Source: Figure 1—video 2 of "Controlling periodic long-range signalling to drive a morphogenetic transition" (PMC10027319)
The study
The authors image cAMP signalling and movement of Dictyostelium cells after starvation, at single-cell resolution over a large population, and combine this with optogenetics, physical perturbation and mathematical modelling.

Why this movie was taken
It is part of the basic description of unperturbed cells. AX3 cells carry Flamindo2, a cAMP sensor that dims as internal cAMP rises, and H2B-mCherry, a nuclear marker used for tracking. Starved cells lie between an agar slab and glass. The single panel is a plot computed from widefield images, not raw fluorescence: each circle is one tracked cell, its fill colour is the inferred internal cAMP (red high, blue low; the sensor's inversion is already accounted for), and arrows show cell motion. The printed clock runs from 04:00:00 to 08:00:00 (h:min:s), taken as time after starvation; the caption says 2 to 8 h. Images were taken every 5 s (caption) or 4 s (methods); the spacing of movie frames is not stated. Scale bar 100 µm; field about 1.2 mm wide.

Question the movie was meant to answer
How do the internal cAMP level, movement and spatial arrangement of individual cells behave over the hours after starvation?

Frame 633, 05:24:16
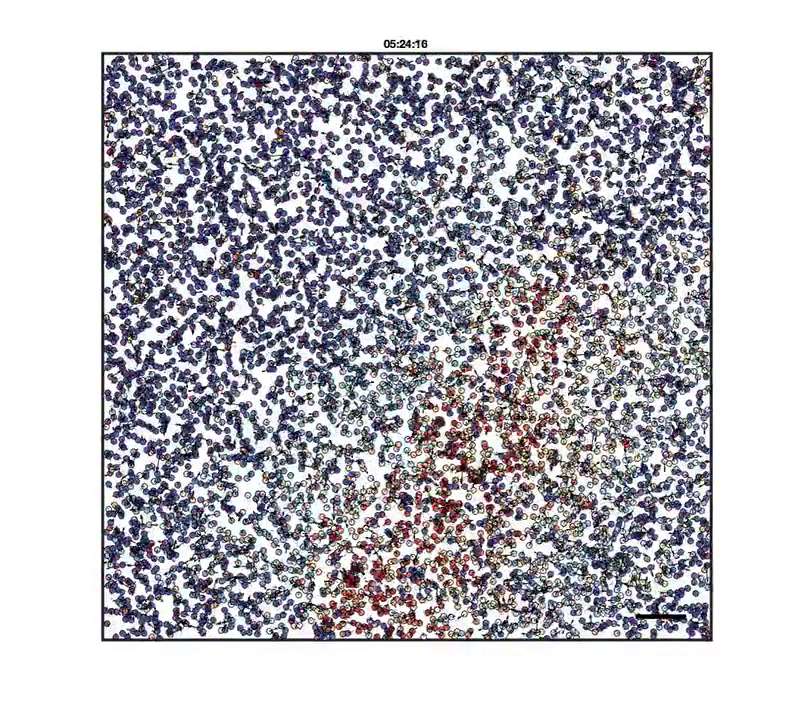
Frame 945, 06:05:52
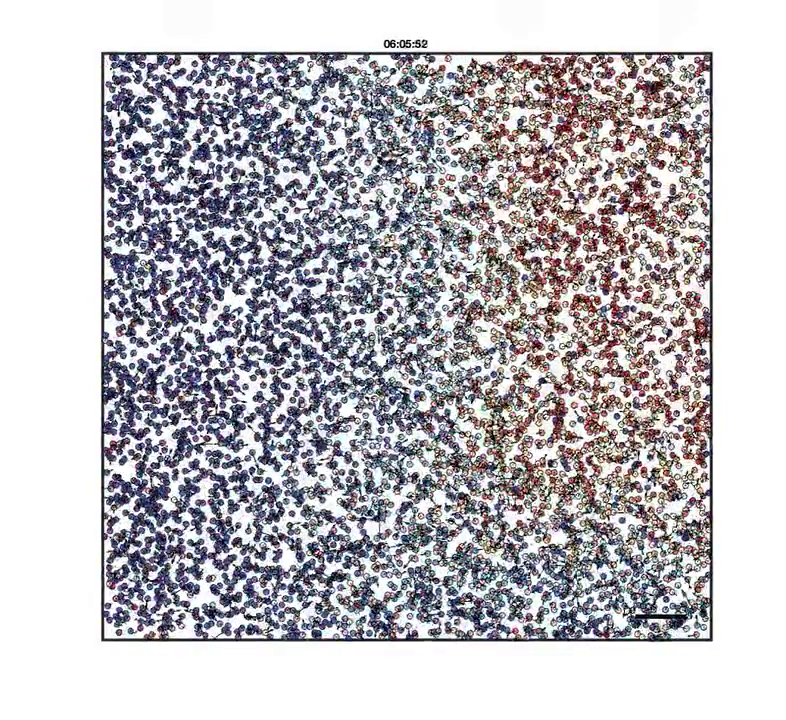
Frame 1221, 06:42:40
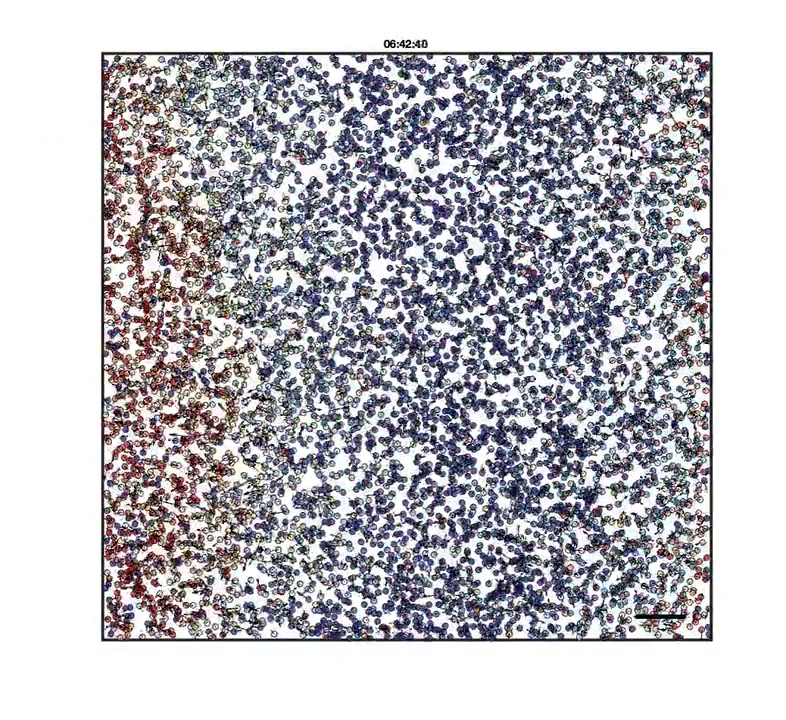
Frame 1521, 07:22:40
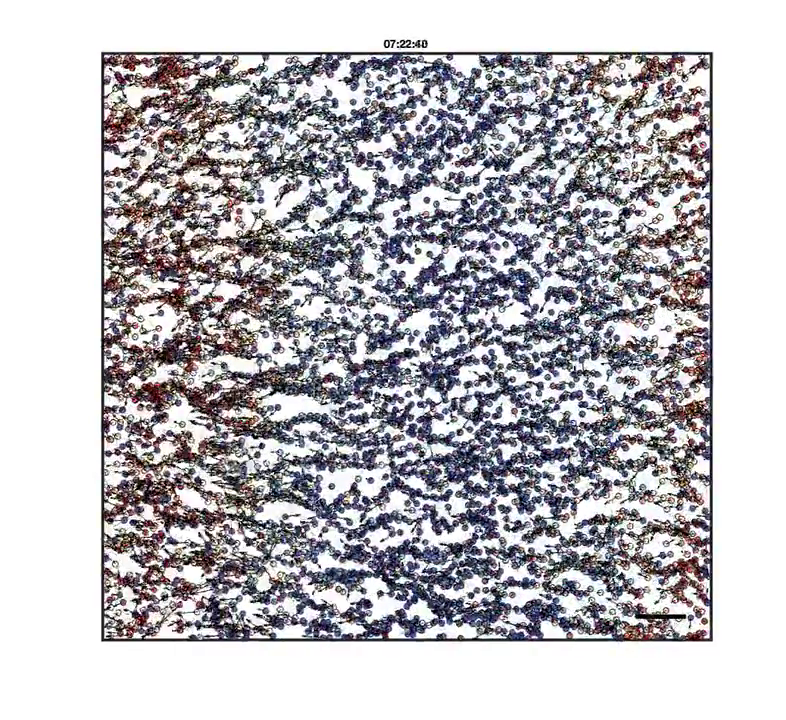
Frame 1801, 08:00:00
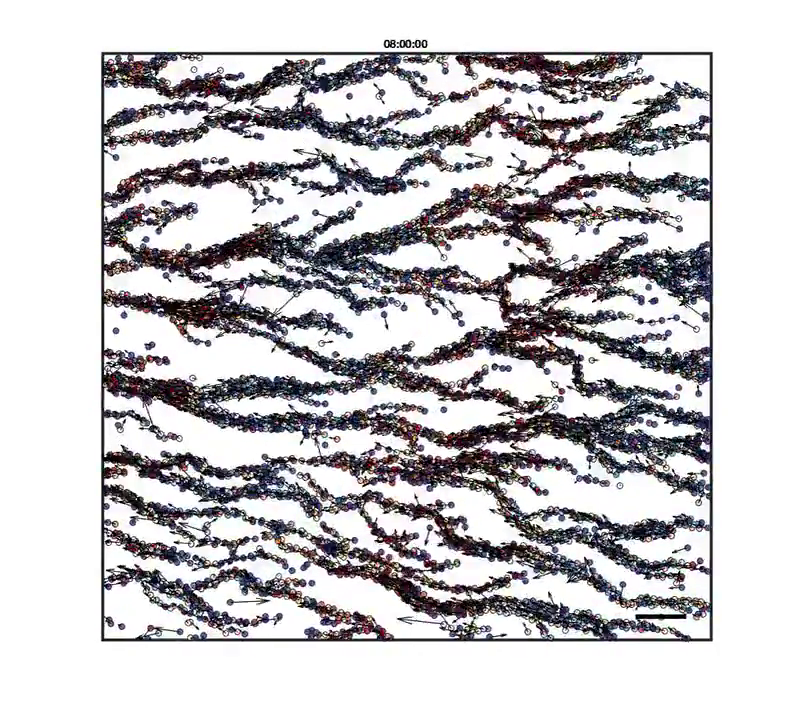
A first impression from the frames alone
Streaming spreads through the population from the source side, as a slow front of its own. Seen: near 07:19 the cells on the side the waves enter from have open gaps and chains, while the far side still looks like a carpet. At 07:26, 07:32 and 07:39 the wide lanes reach further across, and the far side has them only late. The order persists in frames where the cAMP band lies elsewhere, so it is not just wave phase. Inference: the transition takes roughly 20-30 minutes to cross about 1.2 mm. That is much slower than the cAMP wave (about 270 µm/min) but about ten times faster than the cells move (3-4 µm/min), so cells carried by the flow cannot be spreading it. Possible causes are a spatial gradient in developmental age, a stronger history of guided steps near the source, or tension and space opening as cells near the source leave first. The notes treat streaming as field-wide.

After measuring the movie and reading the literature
Streams start patchily; no general front found
In one field of starving amoebae, the half nearer the wave source gathered into streams about ten minutes before the other half, but in a wide-field movie only one of six aggregation territories showed a delay with distance as steep as that, so a general streaming front is not supported.

Starved Dictyostelium cells follow cAMP waves back toward their source and gather into streams. The first reader saw streams open first on the source side and proposed a slow streaming front.

What could not be tested comes first. In the wide-field movie I measured radial alignment only, not gaps or clumping. The main field's distance from its source is unknown. No cause was tested.

Seen: the local asymmetry. Waves enter the late field from the left. With motion arrows removed, the left half becomes clumped, gapped and aligned about 8-11 min before the right half in low-cAMP frames, and 6-11 min before it in high-cAMP frames, on 3 of 3 measures. Slopes are positive on 5 of 5 measures, with no comparable gradient across the waves. The delay is shorter than the 20-30 min claimed.

Its shape is only partly front-like. On 3 of 3 measures the earliest column is the second of six and the latest the fifth, so the order turns back at both ends. The far edge is clearly early for variance alone, and not early for anisotropy or occupancy. A low-power shift test finds the distance correlation unremarkable (p = 0.25 and 0.42, two measures). Denser blocks open later on 2 of 4 measures, but density does not remove the distance effect.

The wider test is one dish with six territories. Alignment rises in all six beyond the mound. Onset does not depend on distance when pooled: -0.9 to +1.9 min/mm, intervals within -4.6 to +6.2. Artificial delays of 9 and 15 min/mm came back as 7.3-8.0 and 13.0-13.7. Counts qualify this: 1 of 6 territories has a slope of 7.0-11.2, another 5.8-8.2, and 4 of 6 are near zero, mixed or negative. The artificial delay was not recovered in one territory. A noisier first estimate did not exclude 9 min/mm. The spiral-core movie is inconclusive.

Inferred: streaming begins nearly together across a territory, with local scatter (SD about 7 min, fit error included), and this field samples an early and a late patch. This is compatible with the paper's view that wave frequency controls collective migration and its expectation of similar cell state across the field, though neither concerns streaming order directly. Fig. 2-figure supplement 1 seems to show the asymmetry without comment. Six searches found no measured streaming front. A front confined to this field, or to some territories, remains possible; a general one is not supported.

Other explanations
1. A genuine slow front in this field. For: positive distance slopes on 5 of 5 measures, none along y. Against: lag profile turns back at the far end on 3 of 3 measures; only 1 of 6 wide-field territories is as steep. About 18%. Its proposed causes (developmental age, guidance history, tension or space) are all untested.

2. Local cell density as sole cause. For: +1.65 ± 0.52 (variance) and +1.27 ± 0.37 min (gaps) per 1% initial coverage; the sparsest strip (0.80) has early variance onset. Against: no clear effect for anisotropy or occupancy (2 of 4 measures); the distance term remains at about 7-11 min/mm; part of the link is built into a coverage measure; early wide-field brightness correlates with onset at only r = 0.19. About 10%; as a contributor, about 50%.

3. Display or border artefact. Against: arrows removed, order kept at matched phase. Border effects on the outer strips are not excluded. About 5%.

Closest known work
Nearest opened: PMC10027319, the source. Same movie and the same transition, averaged over the population; it does not give spatial order of onset in the parts read. What is left beyond it is one field's ten-minute near-far difference, without a general front.
PMC10865387 (opened, passages): proximal cells move in and relay cAMP outward to recruit more; qualitative, no streaming front measured there.
PMC3642071 (opened, passages): models when streams form as signalling and degradation vary; no spreading onset in what was read.
PMC6592521 (opened, passages): streaming begins at about 7 h; no spatial front in what was read.
PMC6408547 and PMC6478855 (abstract openings only): centres form where density is higher; cAMP waves persist in streams.
Six searches, titles and abstracts of openly licensed papers only, found no measured streaming front.

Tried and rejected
- A check: the fit included the mound ring at 0.25 mm, which never crosses the threshold, giving meaningless negative slopes. In territories (300,519) and (575,271) some rings beyond 1.1 mm were later, in the direction of a front.
- A check: threshold-crossing onsets were noisy and could not exclude 9 min/mm (+4.0, -2.1 to 12.7; +9.6, -2.5 to 14.7). Replaced by logistic fits after seeing this.
- A check: one fit at threshold 0.2 extrapolated wildly (slope 36); a check rejects out-of-window onsets. The domain mask was also tightened after a check.
- A check, fig4-video1: slopes from -61 to +68 min/mm depending on threshold; the automatic scale-bar reading (42 px) is longer than the bar looks, so the range is about 0.14-0.33 mm or somewhat more. A check's crop of this movie was wrong.
- Single cells were not tracked; coverage stands in for density.

